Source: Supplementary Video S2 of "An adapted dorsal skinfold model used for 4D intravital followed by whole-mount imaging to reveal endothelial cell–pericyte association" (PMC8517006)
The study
The authors describe a light-weight window chamber fitted on the back skin of living mice, with a tumour fragment implanted in the exposed fascia. Under isoflurane anaesthesia they image vessel cells and blood flow over time by confocal/multiphoton microscopy, then stain the same tissue as a whole-mount.

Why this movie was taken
It is an example of following an injected blood marker in tumour vessels. The tumour is a Lewis lung carcinoma in an eNOStag-GFP mouse. Green: endothelial cells (GFP). Red: long-circulating PEGylated nanoparticles labelled with rhodamine, injected into the bloodstream. Single panel, 13 frames. The matching figure shows sequential maximal projections starting 2 h after injection; the movie's frame interval is not stated, and it has no clock or scale bar. The paper also cites this video for bright-field blood flow, but this file is fluorescence.

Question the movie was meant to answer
Where are the nanoparticles relative to the tumour vessels, and does their distribution change over time?

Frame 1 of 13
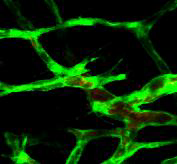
Endothelial cells of a Lewis lung carcinoma have built this irregular network, and their GFP, fused to a truncated eNOS tag, outlines the vessel walls; the tumour cells, pericytes and matrix filling the dark spaces are unlabelled. Tumour vessels in general grow under VEGF, which loosens junctions and drives sprouting, so they are often uneven in calibre, poorly perfused and patchily leaky. PEG slows clearance of the rhodamine nanoparticles, keeping them circulating for hours, and their size should hold them in the lumen unless the wall has gaps or endothelial cells take them up. The experiment asks whether they stay inside, collect at the wall or escape.

At this point, probably about 2 h after injection, the particles are still mostly intravascular: they fill the wide, branching vessel dimly, bounded by endothelium, while the surrounding tissue is almost empty. Several thin branches carry little detectable marker, suggesting narrow lumens or weak perfusion. Brighter particle patches sit near the base of a blunt sprout, perhaps stalled in its lumen or held by the endothelium; a projection cannot separate these. Angiogenesis appears active, since endothelial cells extend pointed sprouts with fine, filopodia-like processes into avascular tissue, as tip cells do. In this mouse line the tag sits in endothelial membranes, Golgi and filopodia (PMC6018425), so the strongest GFP patches probably mark thick or overlapping cells, and they do not measure eNOS activity.

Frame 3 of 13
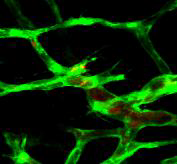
Nanoparticles have now reached, or become concentrated in, the filopodia-bearing sprout: a compact rhodamine focus appears at its edge near the base of the fine processes, with weaker marker overlapping the GFP behind it. It was faint before and brightened abruptly at the end of this interval. A blind-ended sprout lumen has little through-flow, so particles pushed in from the parent vessel could lodge there. Endothelial uptake, a small leak at immature tip junctions, or an unlabelled phagocyte carrying particles could give the same picture, and whether the focus persists or spreads will help separate these.

Within the wide vessel, marker also gathers into a brighter patch beside the thick endothelial wall near the branch point, perhaps in slow or uneven flow. The surrounding tissue stays almost free of particles, arguing against widespread leakage. The vessel network holds its layout while the finest endothelial processes change shape slightly, consistent with filopodia probing the matrix, although no sprout has clearly advanced.

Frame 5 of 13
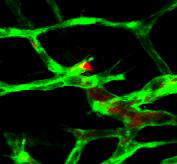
Nanoparticles now appear to be leaving the filopodia-bearing sprout at its tip. Marker first intensified inside the sprout while only a speck lay just beyond its GFP edge. The sprout interior then dimmed as a much larger, intense deposit formed at the tip, mostly without GFP overlap. That order fits particles filling a blind lumen and then escaping through a gap between immature endothelial cells. The deposit gained about twice the signal that the interior lost, so emptying of the sprout alone may not account for it and more particles probably arrived meanwhile. Particles brightest earlier in the parent vessel, near the blunt sprout's base, fade over the same interval; they may have been a source, but no movement between the two is visible. Brief, local vascular "bursts" of nanoparticles have been described in other tumours.

This weakens the earlier idea of particles simply lodged in the lumen or taken up by endothelium. Still, a thin, GFP-poor tip pouch or a particle-loaded phagocyte moving past could look similar in projection.

Elsewhere the endothelium still contains the marker: the wide vessel remains filled and its surroundings dark, so leakage looks confined to one weak point. The sprout's longest fine process has become undetectable, possibly through filopodial retraction, while the blunt neighbour throws out a long, faint filament, so tip probing continues.

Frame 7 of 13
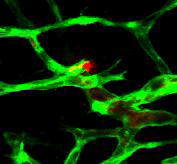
The leaking sprout goes on feeding its extravascular deposit, which grows by about half while staying at the tip. Its outer edge becomes ragged with a faint halo, as expected if particles creep slowly into the matrix, although glow from such a bright signal could add to the halo. Over the same interval, rhodamine marker returns along the sprout, overlapping the GFP back toward its base. Because the inside and the outside brighten together, one emptied load cannot explain both; repeated or continuing supply fits better. Staying in place also makes a passing phagocyte less likely, though a resident one could still be taking up particles.

The endothelial tip is remodelling: its small GFP-bright end bulb is lost, through retraction or detachment. The neighbouring blunt sprout's long filament shortens and its end becomes a short fork, consistent with filopodia being drawn in and reshaped. In the wide vessel, the bright patch near the thick wall fades into the dimmer luminal marker, which favours particles being redistributed by flow over stable wall binding.

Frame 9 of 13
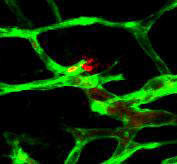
Nanoparticles are now dispersing from the leak into the tumour interstitium. The single extravascular deposit breaks up stepwise: a small cluster separates from its outer side, and fainter specks appear farther out, some toward the neighbouring fine process. Discrete outlying specks make glow an insufficient explanation for the earlier halo. The bright core has not shrunk, and the signal outside the GFP rises by roughly a fifth, so particles probably still leave the sprout while others spread outward. The core is bright enough to saturate, which hides part of its contribution. The uneven spread probably reflects interstitial fluid carrying particles through gaps in the matrix, although uptake by several unlabelled phagocytes could also create clumps.

Inside the sprout, marker condenses into a compact focus nearer the base, while the stretch leading to the tip loses signal. Some of the last particles outside may have come from that stretch, and the supply behind them may be running down. The focus could be a luminal pocket or endothelial uptake.

The blunt sprout's fork shortens, suggesting its filopodia were transient, and the neighbouring fine process gains a brighter tip. The wide vessel still retains its marker, with no comparable leak.

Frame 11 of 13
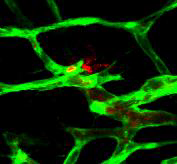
Nanoparticles now bridge the space between the leak and the neighbouring fine endothelial process. Specks that lay between them strengthen into a band, first partial and then nearly continuous, that reaches the process. The separated outer cluster meanwhile fades into a weak haze and the core lengthens toward the blunt sprout. The total signal outside the GFP barely changes, so this looks mainly like redistribution of particles already outside. The one-sided spread suggests that gaps between tumour cells or matrix fibres guide them, perhaps with interstitial fluid. A migrating phagocyte stretching or shedding loaded material could also draw the band; its narrow, straight outline is partly a compression effect and cannot by itself show a channel.

Inside the leaking sprout, the compact focus holds its place while the deposit outside rearranges. This favours trapping in a closed pocket or endothelial uptake over ongoing flow to the leak, though slow supply remains possible.

The fine process briefly sends out a long, faint filament, most of which is then lost along with the bright tip, consistent with filopodial extension and retraction. Marker brightens again in the parent vessel near the blunt sprout's base. The wide vessel's marker fluctuates without a lasting loss, probably through uneven flow, and its surroundings stay dark, so leakage remains local.

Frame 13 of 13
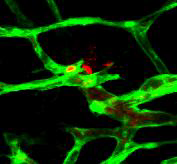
Nanoparticles are collecting at the neighbouring fine endothelial process. The band that led to it breaks up, and its far end condenses into a compact focus beside the process tip, which then elongates and overlaps the tip. Signal on this far side stays nearly constant overall, so scattered particles seem to be gathered together with little new supply. Passive spreading should dilute particles, so this re-concentration makes my picture of fluid-driven flow through matrix gaps insufficient. A phagocyte gathering its load fits better, perhaps a macrophage; in another tumour model, nanoparticles moved from vessels into perivascular host cells within 1–3 h (PMC4711745). Capture by the process itself is also possible, or particles could be piling up against a barrier.

The main deposit stays compact at the leaking sprout's tip, and a weak, patchy haze persists beyond it. The sprout's internal focus also persists and brightens slightly, further supporting trapping or endothelial uptake.

The wide vessel keeps its shifting, dim luminal marker, with no new leak. Over the movie, then, most of this endothelium retains the particles; escape and redistribution centre on one sprout, where the wall is probably immature.

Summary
Endothelial cells of this tumour form an irregular, sprouting network that carries PEGylated nanoparticles and mostly keeps them inside. No clock is shown, so times are frame numbers; frame 1 is probably about 2 h after injection. In frame 1, marker dimly fills the wide vessel, and the tissue outside is nearly empty. By frame 3, particles concentrate in one filopodia-bearing sprout. By frame 5, an intense deposit lies at its tip, largely beyond the GFP, most likely because particles escaped through a gap in an immature wall. The deposit grows by about half by frame 7 while marker refills the sprout, so supply continues. Marker inside then condenses into a focus near the sprout's base (frames 9–13). Outside, the deposit breaks up and signal still rises by frame 9, after which it levels off. Particles bridge the gap to a neighbouring fine endothelial process by frame 11 and re-concentrate there by frame 13. Passive spreading alone does not explain that; phagocytes or capture by the process may contribute. Meanwhile, fine endothelial processes extend and shorten, but the network layout holds and no sprout clearly advances.

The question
The movie answers this partly. Most of the network keeps nanoparticles within its endothelial outlines, as the wide vessel shows from frame 1 to frame 13 with no lasting loss of marker. Their distribution does change, mainly around one sprout: marker accumulates there (frame 3), appears beyond its tip (frame 5), increases outside until about frame 9, then redistributes unevenly (frames 9–13), while a focus persists within the sprout's GFP. Local leakage is the best reading, but crossing of the wall is inferred. Maximal projections cannot separate lumen, wall and overlying cells, and phagocytes are unlabelled. The brightest deposit saturates and the file is compressed, so amounts are relative and fine shapes outside are unreliable. With no frame interval or scale, neither leak rate nor distance travelled can be measured, and one field cannot show how common such leaks are.

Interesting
1. Only one sprout leaks visibly, although other sprouts, including the blunt neighbour, carry similar fine processes. Junction maturity or pericyte cover may differ locally. I am fairly confident the leak is local, but unsure of the cause. Whole-mount staining of the same sprout for VE-cadherin, NG2 and collagen IV would test this.

2. A compact particle focus persists and brightens slightly inside the leaking sprout while the outside deposit rearranges (frames 9–13). It could be a sealed luminal pocket or endothelial endosomes; confidence in trapping is moderate, in either mechanism low. High-resolution z-stacks with lysosomal and luminal-membrane markers, or electron microscopy, would separate them.

3. Escaped particles gather beside a fine endothelial process (frames 11–13) after it extends and loses a long filament (frames 10–11); far-side signal stays nearly constant as it becomes compact. A macrophage may be gathering them, or the process may capture them; the filament's loss could be coincidental. Confidence is low. Imaging with a macrophage reporter, then repeating after macrophage depletion, would test this, with z-stacks checking for contact or uptake.

